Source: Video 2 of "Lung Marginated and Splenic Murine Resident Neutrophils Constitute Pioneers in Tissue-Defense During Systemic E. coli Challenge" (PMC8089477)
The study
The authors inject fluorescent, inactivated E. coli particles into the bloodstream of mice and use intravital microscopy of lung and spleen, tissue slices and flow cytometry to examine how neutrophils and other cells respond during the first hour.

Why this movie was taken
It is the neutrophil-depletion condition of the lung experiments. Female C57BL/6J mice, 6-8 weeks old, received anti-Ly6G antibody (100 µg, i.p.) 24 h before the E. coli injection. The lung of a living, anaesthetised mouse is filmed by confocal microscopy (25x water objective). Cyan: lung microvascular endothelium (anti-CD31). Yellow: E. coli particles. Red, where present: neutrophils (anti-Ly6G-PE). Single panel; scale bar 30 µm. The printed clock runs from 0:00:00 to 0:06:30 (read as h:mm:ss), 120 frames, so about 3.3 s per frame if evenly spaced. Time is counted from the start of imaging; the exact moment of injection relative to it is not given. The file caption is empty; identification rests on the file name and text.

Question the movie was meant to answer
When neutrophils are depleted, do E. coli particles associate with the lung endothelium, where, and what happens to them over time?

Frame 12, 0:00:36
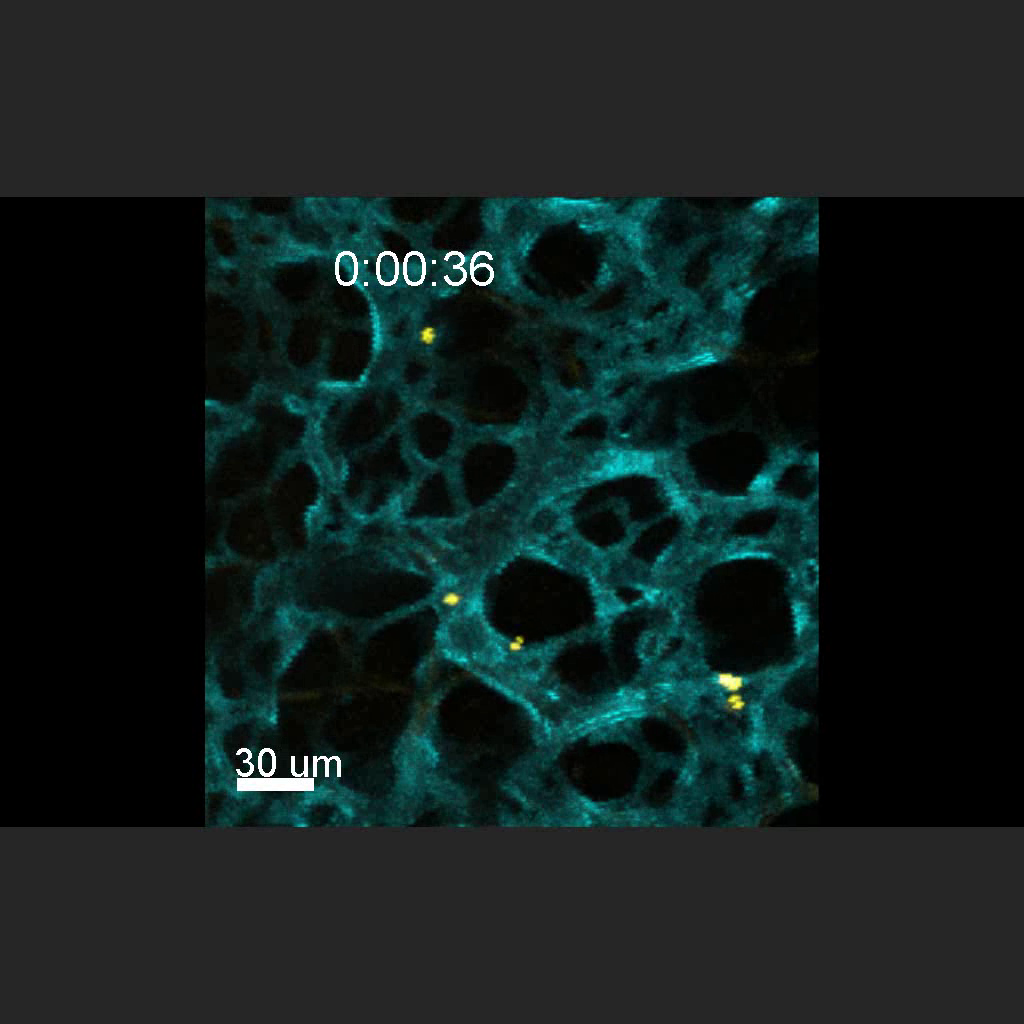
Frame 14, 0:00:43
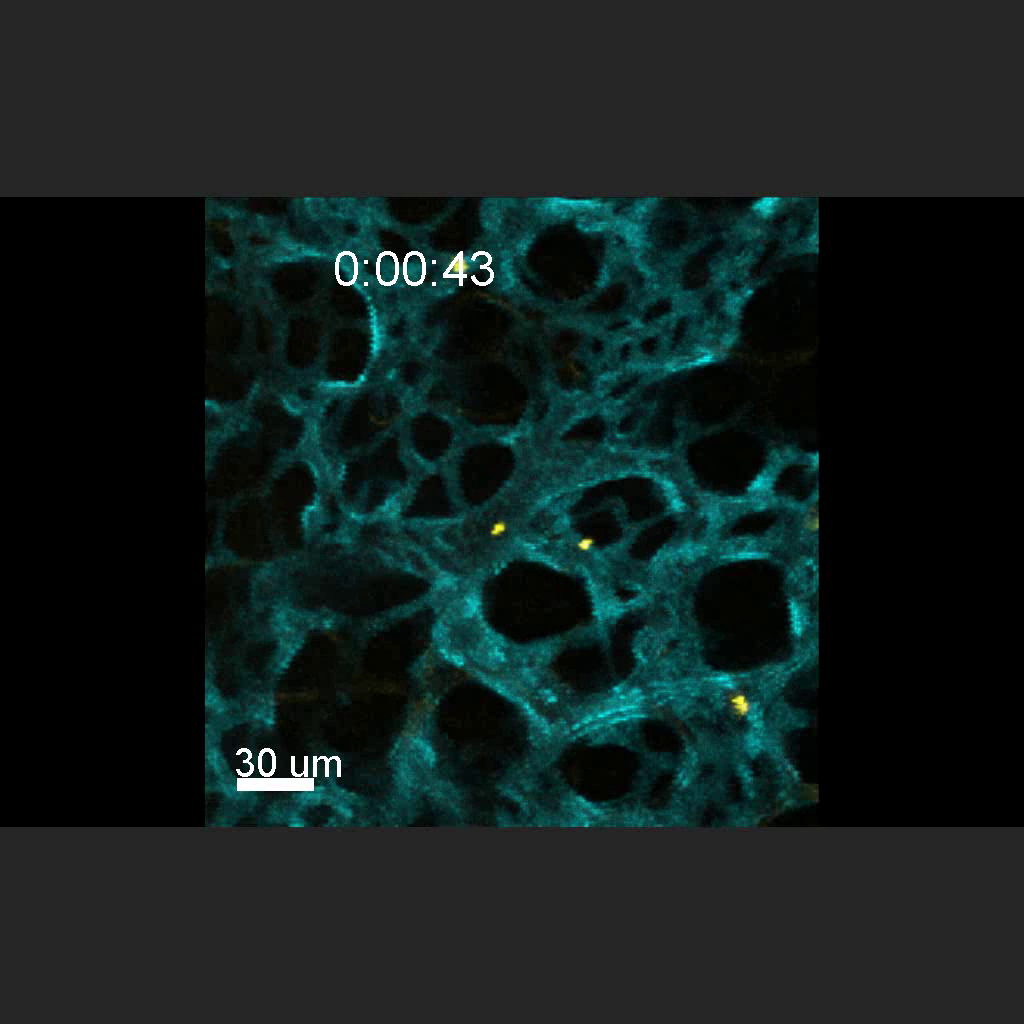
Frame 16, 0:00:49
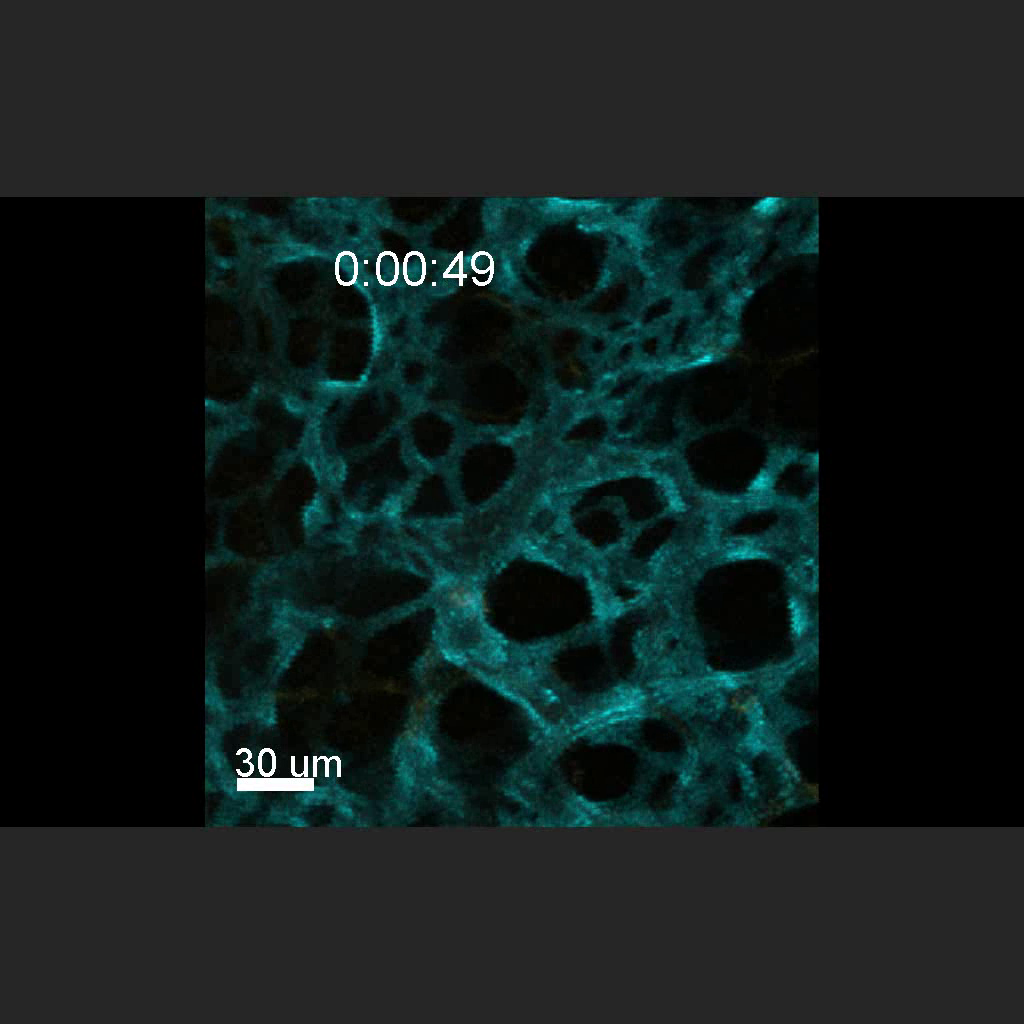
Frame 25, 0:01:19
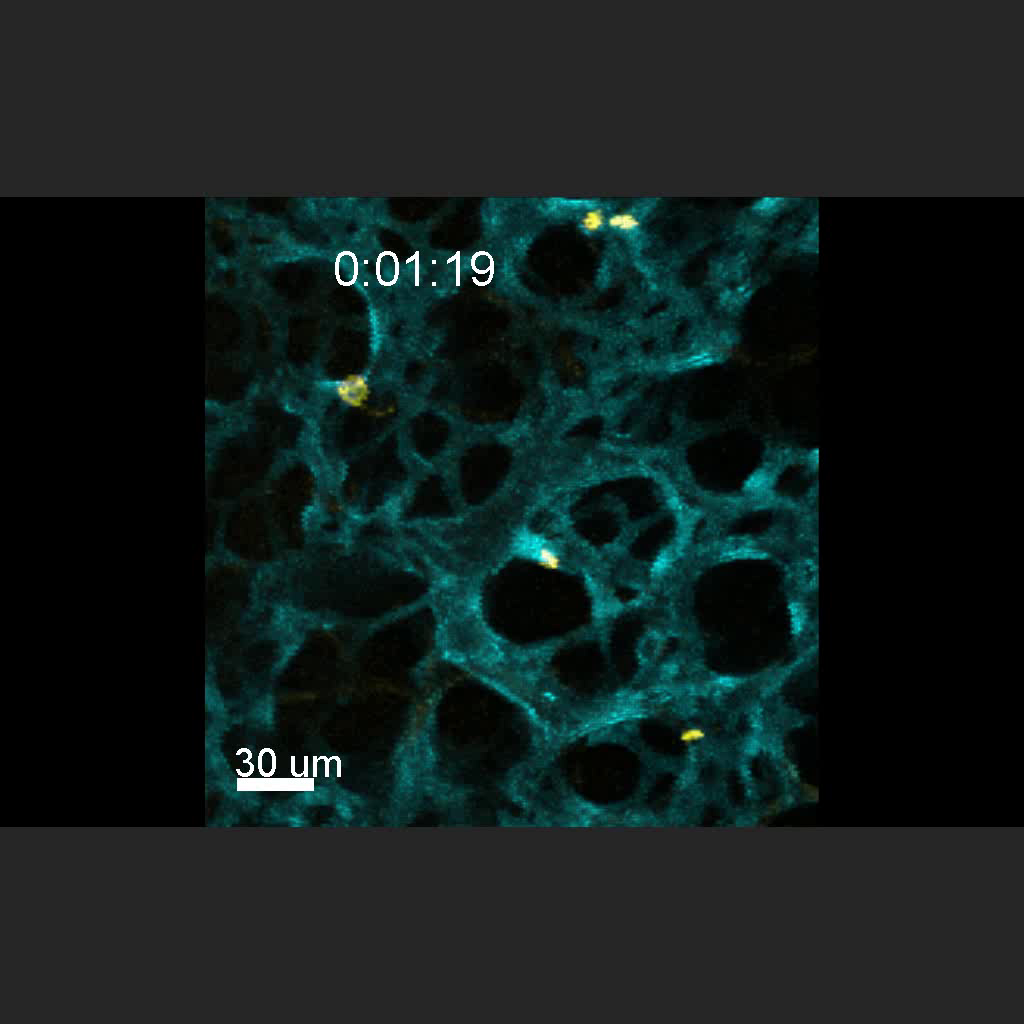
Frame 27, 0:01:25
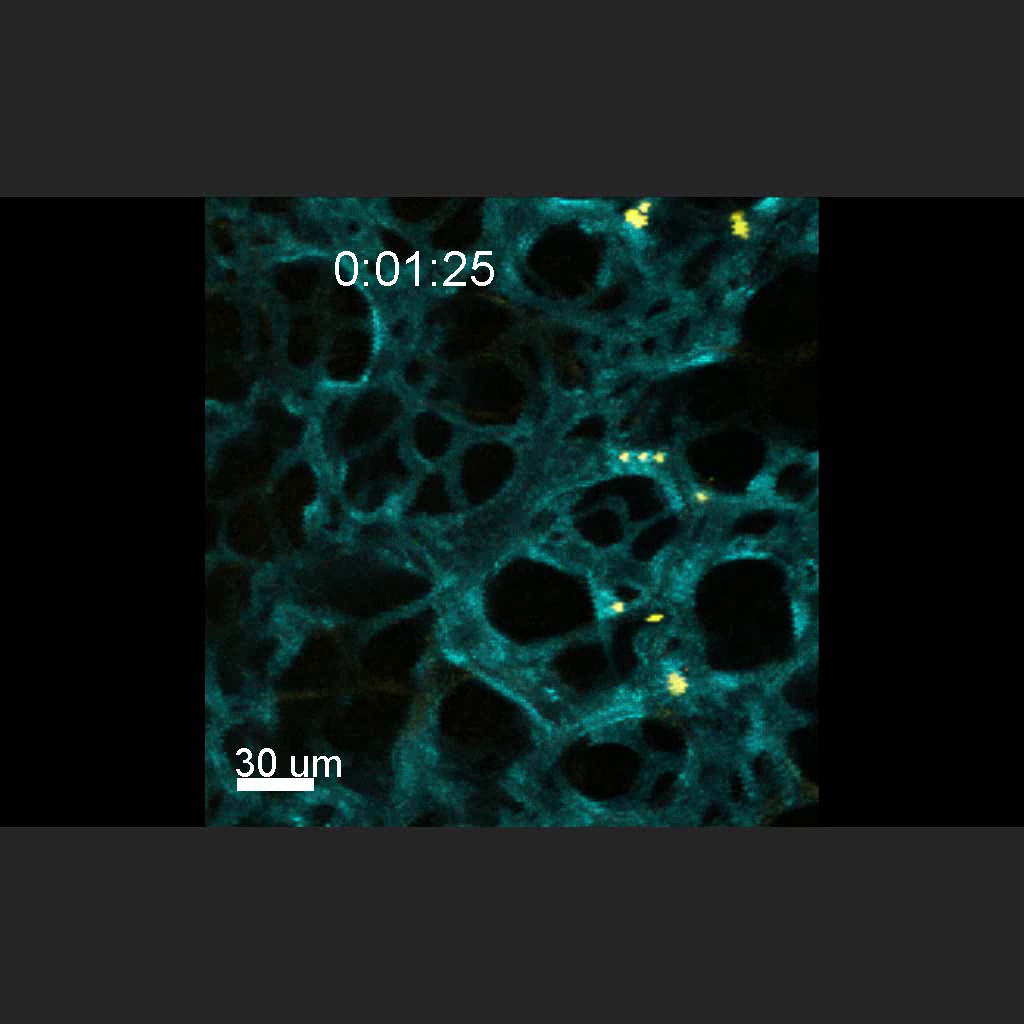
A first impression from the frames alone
Transient CD31-bright objects move through the capillaries, some carrying E. coli and some not. Seen: patches of raised CD31 signal, roughly 10-20 µm long, appear and go within seconds while neighbouring walls keep their brightness. At 1:12-1:22 one on the central airspace's upper wall coincides with a bacterial deposit. The deposit creeps about 7 µm and both are gone by 1:25. At 1:25 a patch coincides with three bacterial spots. Other patches (0:36 and 2:54-3:03) have no evident bacteria on them. Known: platelets and many leukocytes carry CD31. Inference: CD31-bearing platelet aggregates or leukocytes may carry or slow bacteria in this depleted lung. This would be a neutrophil-independent pathway that the endothelial label reveals by accident. A local depth shift, or a capillary filling and bulging, is the main alternative.

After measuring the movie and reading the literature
Unidentified CD31-bright bodies in a neutrophil-depleted lung
In one film of a neutrophil-depleted lung, bright patches carrying the vessel marker CD31 come and go in the capillaries, probably labelled cells or clumps in the blood; one clearly holds injected bacteria, but overall contact with bacteria is not shown to exceed chance.

Three tests limit this report. Overlap of the patches with bacteria does not beat time-shifted data. The patches' identity cannot be tested with the labels present. No second depleted lung, and no film from before injection, is available.

The film was taken to show that, without neutrophils, lung endothelium catches E. coli but lets go. It also shows patches brighter than the wall in the CD31 channel. Strict detection gives 64 bright and 3 dark detections, 62 of the 64 in frames 11-64. These are repeated views of roughly a dozen bodies, estimated by eye. Looser settings are less clean: 183 bright, 63 dark. The late absence is real: pasted-in patches were recovered 39 of 39 times.

At a fixed point brightness rises about 1.5- to 2-fold or more, stays for one to several frames and drops. Control walls do not follow. Neighbouring brightness stays within 0.93-1.01, and local shift is below one pixel in 10 of 11 cases checked, with 1.65 px at frame 23. The patches are cyan without red. This favours labelled bodies in the blood over a change of depth, which I keep at about 15% because some sites brighten repeatedly. Montages suggest movement along septa, but no tracking was run.

Anti-CD31 was injected into blood, where platelets and many leukocytes carry CD31. Many patches are larger than a typical neutrophil segment in Video 1, fitting aggregates, though smoothing inflates them. Ly6G+ cells there are not bright for CD31, but that label is dim, and surviving neutrophils can be masked by the depleting antibody. Video 1 also has unexplained bright detections at a looser threshold, so absence in the control is not shown.

One body clearly holds bacteria, for four frames; both end about 5 µm further on, though not in equal steps. A second probably does. Across the population, 11 of 53 detections touch bacteria against 10.6% expected; 6.5% of shifts do as well, and 42 of 53 touch none. Carriage is an example, not a rule. Slowing and capture are untested, as is any trigger by E. coli.

Fig 1H prints frames between the strong events, and Fig 1I does not separate bacteria on the wall from bacteria on a passing body. Fig 1D shows Ly6G-negative E. coli-positive blood events at 5 min, of unknown type. Image_2 and Figs 2-7 remain unopened. The nearest paper opened, a review of lung megakaryocytes, already describes large bodies and platelet aggregates in lung vessels. What is left as new is one film with one clear bacterium-holding body.

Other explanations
1) Depth shift, breathing or a bulging capillary: about 15%. For: repeated sites (top septum at frames 12, 20-24, 27), label filling the septum, 1.65 px shift estimate at frame 23. Against: otherwise small shifts, unchanged neighbours, 64:3.
2) Bacterial light leaking into the CD31 channel, or video colour compression: under 5% for large patches; a real concern at bacterial spots. Against: +0.5 red in patches; six spots over dark background have 0-19 levels of blue excess against 49-90 in the frame 23-26 body.
3) Residual neutrophils with masked Ly6G: about 12% (counted inside the leukocyte share). For: depletion and imaging use clone 1A8; masking is documented (PMC7265525). Against: moving Ly6G+ cells in Video 1 raise the CD31 channel by only 2.4 levels, though its label is dim.
4) Megakaryocytes or fragments: about 5%. For: size, presence in lung vessels (PMC9745136). Against: the review quotes two platelet-releasing events per hour in 2 mm2; my by-eye estimate is a dozen bodies in three minutes in one small field, although passages and release events are not the same count.
5) Antibody clumps: low; cell-sized and apparently deformable, not excluded.
6) Noise: unlikely for the 64 strict detections (3 dark).

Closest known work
Nearest opened: PMC9745136 (opened in part), review: megakaryocytes, cytoplasmic fragments and platelet aggregates occur in lung vessels in live imaging. Same: large non-neutrophil bodies inside lung capillaries. Differs: platelet reporters, and no E. coli in the passages read. Left as new: only CD31-bright patches passing during E. coli challenge in one neutrophil-depleted lung, one of them holding bacteria.
PMC7265525 (opened in part): Ly6G masking and residual neutrophils after depletion; supports rival 3.
PMC8089477 (opened, source): same movie, bodies not mentioned in passages read.
Abstract or title only: PMC9659130 (platelet aggregates induced by E. coli), PMC6212526 (E. coli K12 and platelets in vitro), PMC10906226 (platelet-rich aggregates in lung microvessels, smoke and flu), PMC4521583 (monocytes in lung vessels).

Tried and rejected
Against the carriage reading: contact 11 of 53, within the shifted range; ring test 3.3% against null up to 4.4%; patch and bacterial area r = 0.36 overall but only 0.20 in frames 1-65; most detections (42 of 53) touch no bacteria.
Against the passing-body reading: dark events at looser thresholds; repeated sites; 1.65 px shift estimate at frame 23; unexplained bright detections in Video 1 at 6 MAD.
Rejected: drift, bleaching as cause of late absence (39/39 recovered), simple bleed-through for large patches, CD31-bright neutrophils in Video 1. Literature searches on bacterial capture in lung capillaries gave no match; the search covers open titles and abstracts only.

